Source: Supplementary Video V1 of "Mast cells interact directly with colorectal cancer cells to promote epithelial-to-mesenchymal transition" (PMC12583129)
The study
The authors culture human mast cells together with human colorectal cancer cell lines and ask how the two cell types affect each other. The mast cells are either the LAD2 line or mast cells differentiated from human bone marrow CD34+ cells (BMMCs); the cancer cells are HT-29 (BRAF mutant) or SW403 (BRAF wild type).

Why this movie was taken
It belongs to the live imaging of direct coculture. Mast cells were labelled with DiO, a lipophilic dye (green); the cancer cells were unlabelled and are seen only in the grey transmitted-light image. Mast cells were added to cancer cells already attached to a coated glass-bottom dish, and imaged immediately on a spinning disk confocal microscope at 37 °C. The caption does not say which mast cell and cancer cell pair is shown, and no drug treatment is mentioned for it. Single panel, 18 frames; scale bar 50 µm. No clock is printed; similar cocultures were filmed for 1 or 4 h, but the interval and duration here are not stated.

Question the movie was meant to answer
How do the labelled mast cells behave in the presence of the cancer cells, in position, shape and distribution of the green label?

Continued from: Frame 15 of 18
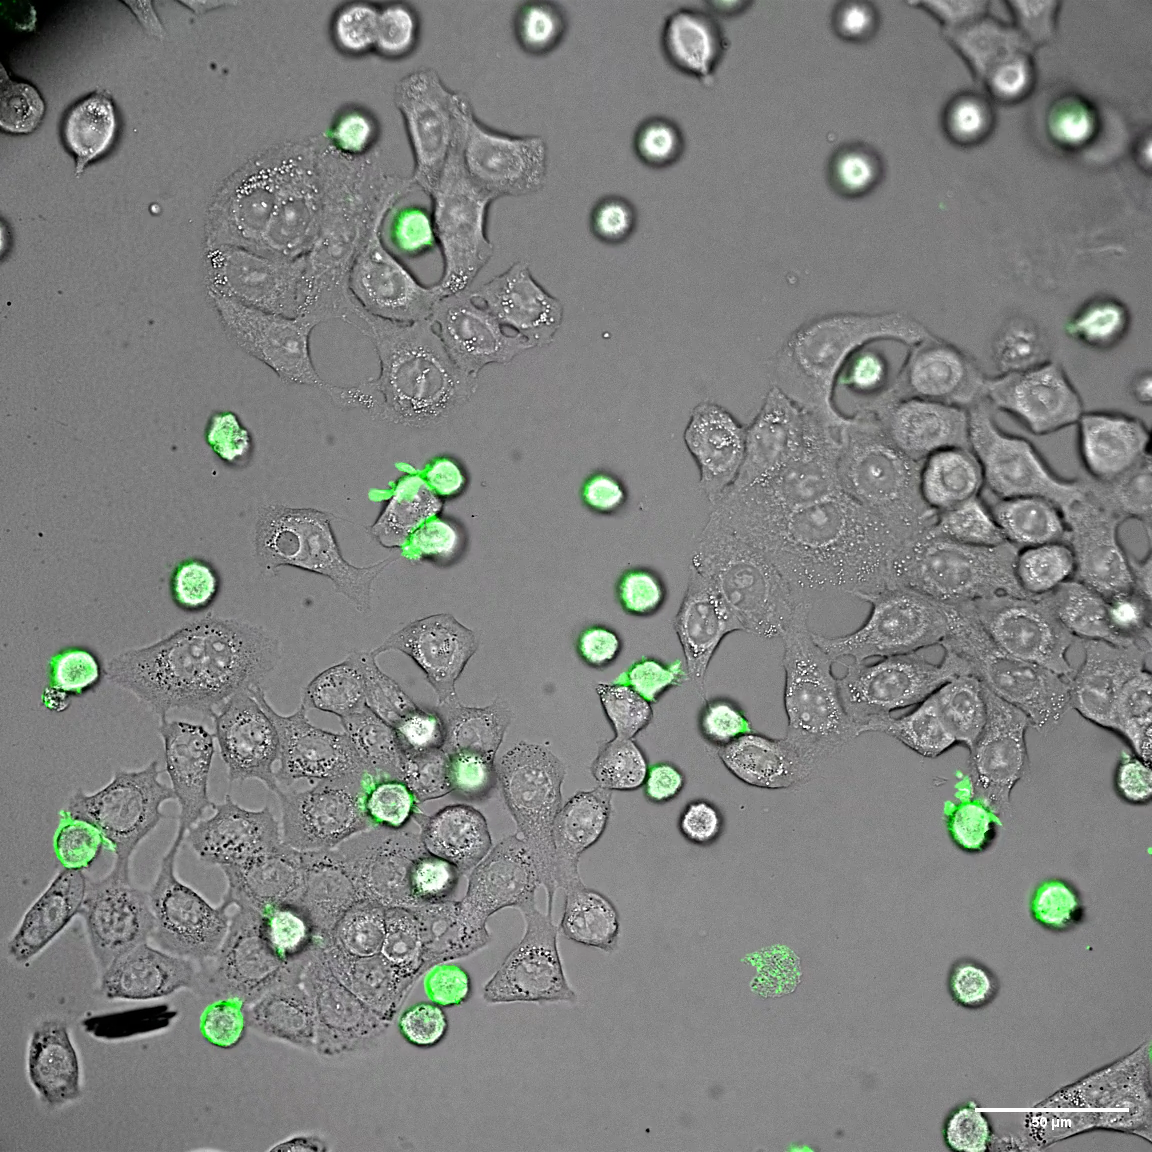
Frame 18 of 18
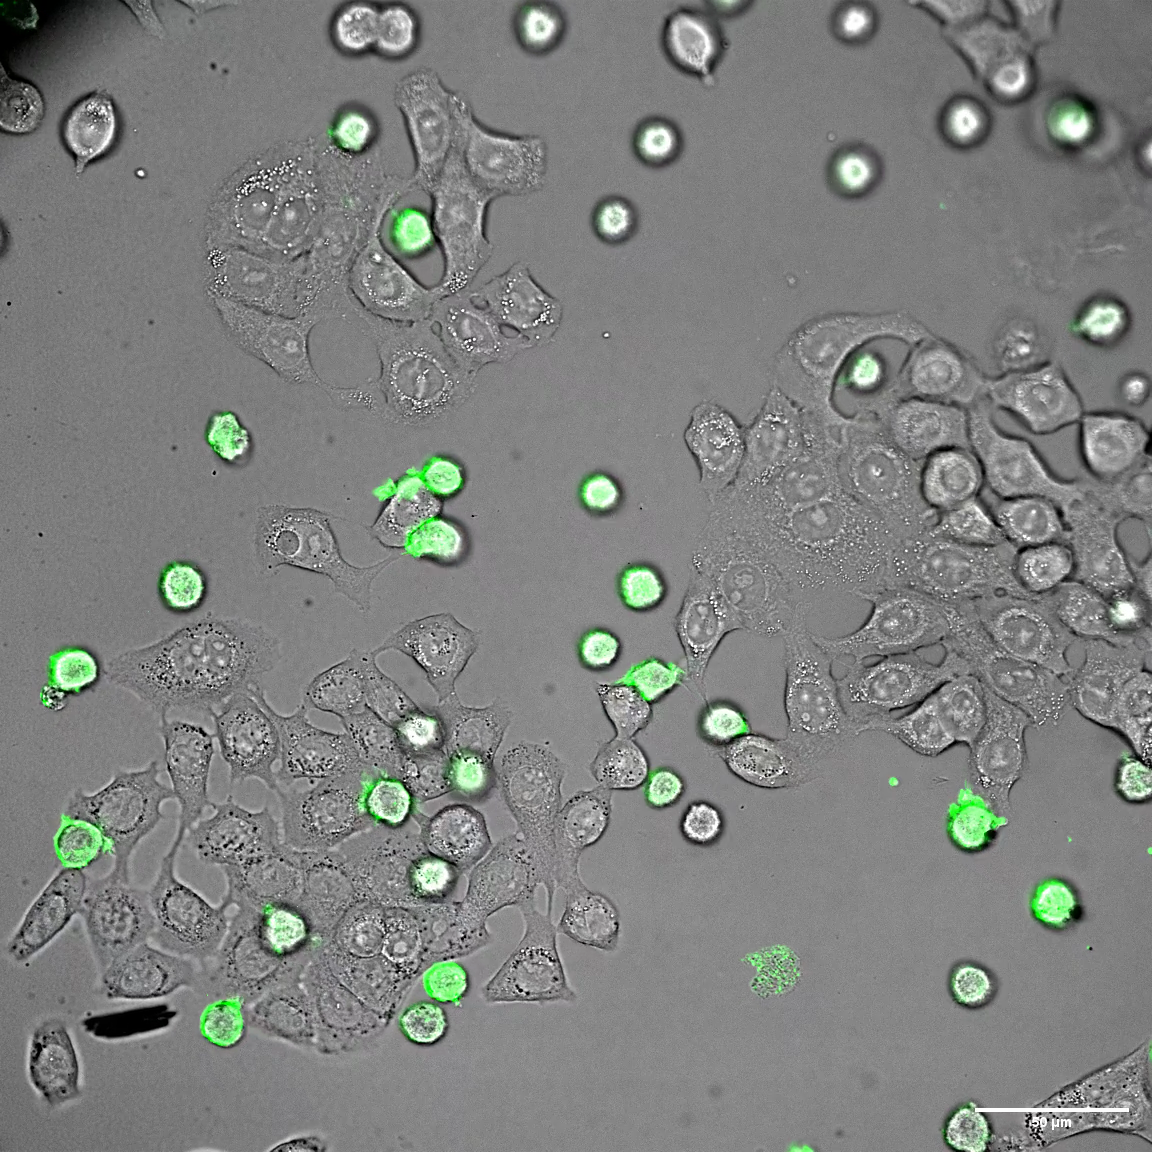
Mast cells end the movie still anchored and still turning over their surface, and one has probably shed membrane. The DiO-rich bead first seen beside the crumpled lobe beneath the right-hand island moves off steadily, about 7 µm per frame, ending about 20 µm from the mast cell over bare glass. The remaining projections collapse into a compact, ragged cap against the tumour cell. The bead is clearly free and was not seen before it lay next to the lobe, so retraction probably pinched it off and medium flow carries it. A loose fragment passing by remains possible, since such fragments have drifted here from the start. It heads away from the cancer cell, so it gives no sign of uptake.

On the doubly held cancer cell, the upper mast cell keeps its sheet over its target and turns its club-shaped far process into a broader ragged patch that still joins the sheet; the tipped lobe is nearly gone. Its partner flattens and stretches along the contact, as if committing more surface to it. A mast cell on the lower-left island pulls in its fingers and becomes angular, with a faint DiO spot beside it on the cancer cells, where a process lay before: a possible membrane deposit, not proven. The cancer cells keep their shape and cohesion, so these contacts cause no visible injury within the movie.

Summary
Mast cells settle among spread, cohesive colorectal cancer cells, and some grip them while continually rebuilding their surface. DiO follows the mast cell membrane; rapid ruffling and retraction suggest actin-driven remodelling around adhesive contacts, though neither actin nor adhesion molecules were labelled. Times are frame numbers because the interval is unknown.

At frame 1, most mast cells are round, but several already touch cancer cells with ruffles or processes, and two hold one cancer cell. By frame 6, the upper of these spreads a sheet over it, while the bridging mast cell broadens its process over a neighbour. At frame 9, the lower partner fans onto the glass as the bridging cell draws back about 3 µm from its tapered neighbour. The fan is gone by frame 12, but the sheet stays to the end; the bridging cell also pulls in its other process by frame 15. Beneath the right-hand island, a lobe crumples with a bead at its tip (frame 15), and the bead lies about 20 µm away at frame 18. Contacting bodies mostly stay put, and the cancer cells remain intact.

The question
Partly. Shape is answered best: some mast cells at tumour contacts form sheets, lobes and fingers that change throughout (frames 1, 6, 9, 15, 18), while many isolated ones stay round. Contacts persist with little body movement, but directed migration toward tumour cells is not seen, and initial attachment largely precedes frame 1. DiO concentrates in protrusions and spreads over a cancer cell (frames 6–18); a detached bead suggests membrane release (frames 15–18), although loose DiO-labelled fragments drift in the medium from frame 1. Transfer into cancer cells is not shown, because overlap cannot be separated from uptake. Without mast cells filmed alone, the tumour cells' contribution to this activity remains uncertain.

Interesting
Mast cells respond unequally: on the doubly held cancer cell, one keeps a sheet while its partner's fan onto the glass collapses, and those in gaps within islands round up. This could reflect maturation, receptor levels, tumour cell state or whether the membrane lands on a cell or on glass. The variation is clear, its cause is not; track many cells with adhesion receptor and activation markers, with tumour-free controls.

A retracting lobe leaves a bead at its tip, which drifts away. Mast cells may release large vesicles or fragments when protrusions fail. Confidence is moderate, because an already loose fragment could have passed the lobe; use faster z-stacks, a second membrane marker, a viability dye and actin inhibitors.

The flat, punctate DiO-labelled object on bare glass moves about 10 µm by frame 7, turning and reshaping, then stops with its outline frozen. It could be a crawling cell or fragment, but the complete arrest also fits a loosened membrane remnant that later stuck. Confidence is low; nuclear, actin and viability labels would distinguish a live cell, an anucleate fragment and debris.

